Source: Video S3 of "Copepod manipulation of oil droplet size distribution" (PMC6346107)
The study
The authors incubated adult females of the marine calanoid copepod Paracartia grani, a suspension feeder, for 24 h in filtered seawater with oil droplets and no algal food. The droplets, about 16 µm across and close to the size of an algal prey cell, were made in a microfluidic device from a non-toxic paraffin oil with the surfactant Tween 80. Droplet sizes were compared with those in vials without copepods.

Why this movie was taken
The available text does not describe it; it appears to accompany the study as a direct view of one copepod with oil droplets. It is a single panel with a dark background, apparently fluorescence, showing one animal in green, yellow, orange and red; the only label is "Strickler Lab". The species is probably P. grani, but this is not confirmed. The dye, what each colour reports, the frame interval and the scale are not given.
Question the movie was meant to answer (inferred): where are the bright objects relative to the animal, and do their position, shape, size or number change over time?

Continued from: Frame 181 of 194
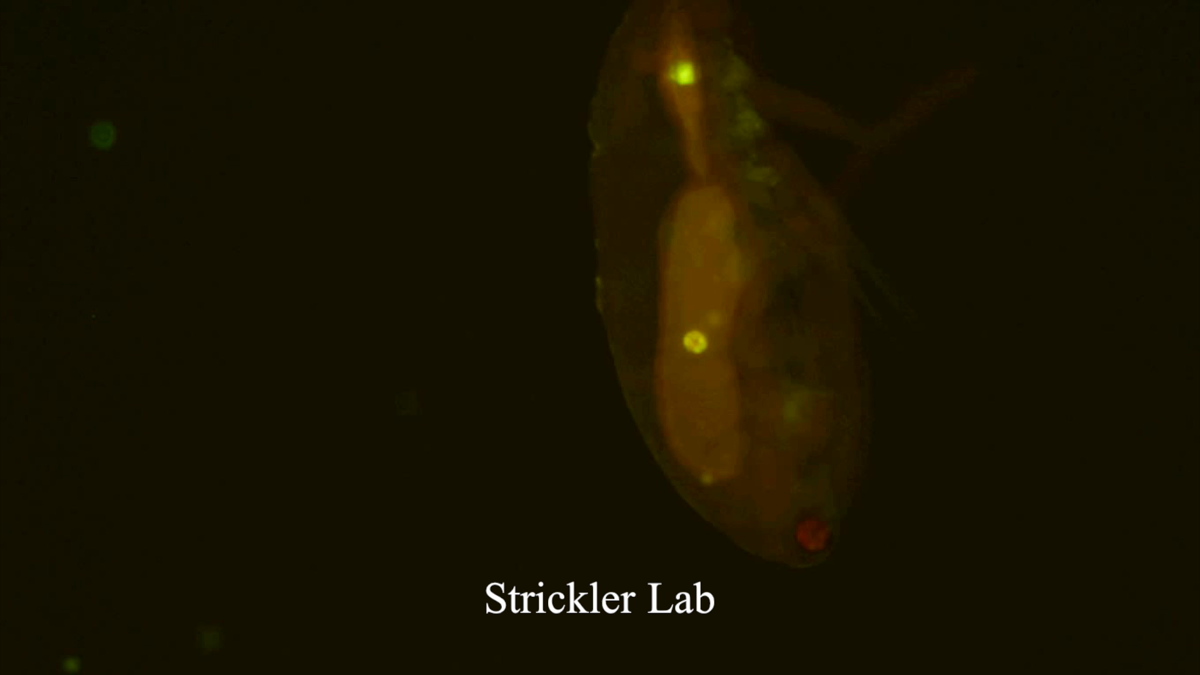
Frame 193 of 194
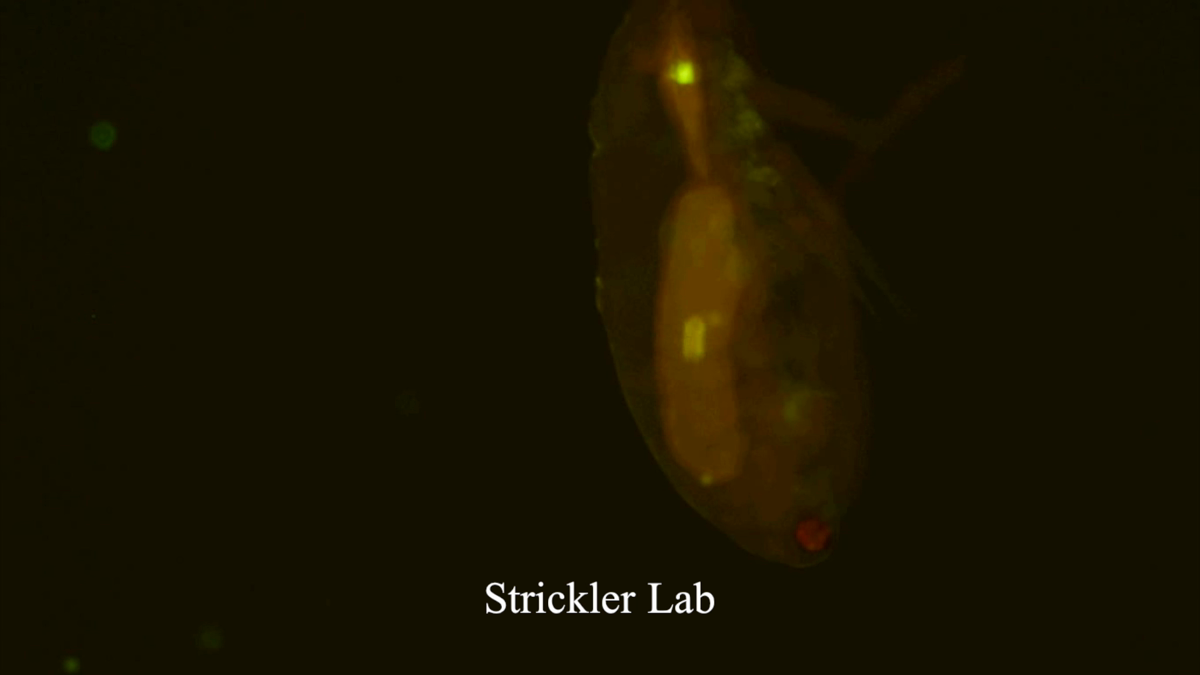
The midgut is still mixing, but the visible strokes are short and stay around the middle. The droplet makes an excursion toward the head, then one tailward to the level of the faint spot, returns to almost its starting place as a round body, and is now smeared again over about two of its own diameters. The waist has eased and the front chamber has slimmed slightly, leaving the gut more nearly tubular, so the circular muscle there is probably relaxing. The beat may really be weaker here, or the images may simply be catching it at intermediate moments.

The droplet briefly had two full-width ends, one at its starting place, yet recovered as one bright-rimmed body of unchanged width, so motion blur again explains the shape better than division. The posterior pair stayed in place, while the glow in the posterior gut still reaches nearly to the midgut. This sequence therefore shows probable swallowed oil being shuttled in the midgut, without visible breakup or passage of a droplet, though either could still occur over 24 hours.

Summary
The copepod's midgut is a muscular tube that shuttles its contents to and fro. Probably circular muscle squeezes one half while the other relaxes, and the displaced fluid carries a probable swallowed oil droplet: headward steps go with a wider front half and a narrower tailward half (step-to-step correlations 0.90 and −0.79). The droplet starts near the head end (frame 1) and moves tailward, then headward and tailward again by frame 13. A temporary neck forms and relaxes at one fixed level, just headward of a fixed faint spot (frames 31 and 88). The strokes vary: a long, steady series (frames 31–49), weaker ones (58–67), strong alternation (70–133), a quieter spell (136–151), renewed strong strokes (154–178) and shorter strokes around the middle (to 193). Beneath the strokes the droplet's usual place shifts tailward, from about three of its diameters headward of the spot (to frame 58) to about one (from frame 94). A bright pair in the narrow posterior gut moves only with the body, but the glow around it spreads headward and nearly reaches the midgut by frame 166. Each image is held for three frames. A companion recording shows about 0.8–0.9 s per image; if that applies here, the movie lasts just under a minute and many stroke cycles take under 2 s. Digestion is not visible.

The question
The movie answers this partly. One bright object lies inside the midgut and a pair in the posterior gut, while others are suspended in the water (frame 1). The midgut object changes position repeatedly (frames 1, 88, 133 and 193) and drifts about two diameters tailward overall, still within the midgut. Neither its number nor its size changes lastingly: when compact its width stays within about 6% of the mean. Its elongated or doubled shapes are best explained by motion blur, because it rounds up at its usual width (frames 7, 40, 109 and 181). The pair sometimes looks merged (frame 193), but viewing angle could explain this. That the objects are swallowed oil is probable, not proven. Breakup, defecation and effects on droplet size over 24 h remain untested, and swallowing itself was not filmed.

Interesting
1. The junction with the posterior gut stays narrow even when the adjoining midgut fills (frame 109), yet the dim stretch beyond it fills with glow between about frames 121 and 166, while the tissue beside it does not brighten. The glow lengthens from the tail side, so posterior contents may be moving headward; leakage from the midgut or a turn into better view are alternatives. The brightening is clear, its source uncertain. In fixed *Oithona*, midgut constrictions were proposed to shape and move faecal pellets, and copepod midgut contraction had not been described before [PMC5957050]. Muscle staining and longer recordings through defecation would test for a valve and for backflow.

2. The strokes change in length, and the droplet's range moves toward the tail. Gut shape alone does not explain this: after allowing for the widths of both halves, the droplet still ends more than a diameter farther tailward. The change comes mostly around frames 49–61, when the droplet also moved off its lane toward the ventral wall, so crossing to a different flow path may matter. Nerves, or fullness in an animal given little digestible food, could also adjust the strokes. The shift is fairly certain, the cause a guess. High-speed imaging of fed, starved and oil-fed animals could separate these.

3. The droplet often shows a bright rim and dim centre, and survives many strokes intact. Dye or surfactant may concentrate at its surface, or the rim may be optical. The rim is clear, its cause uncertain. Confocal imaging of droplets inside and outside the gut, with measured flow and interfacial tension, would test both this and whether gut shear can split oil.

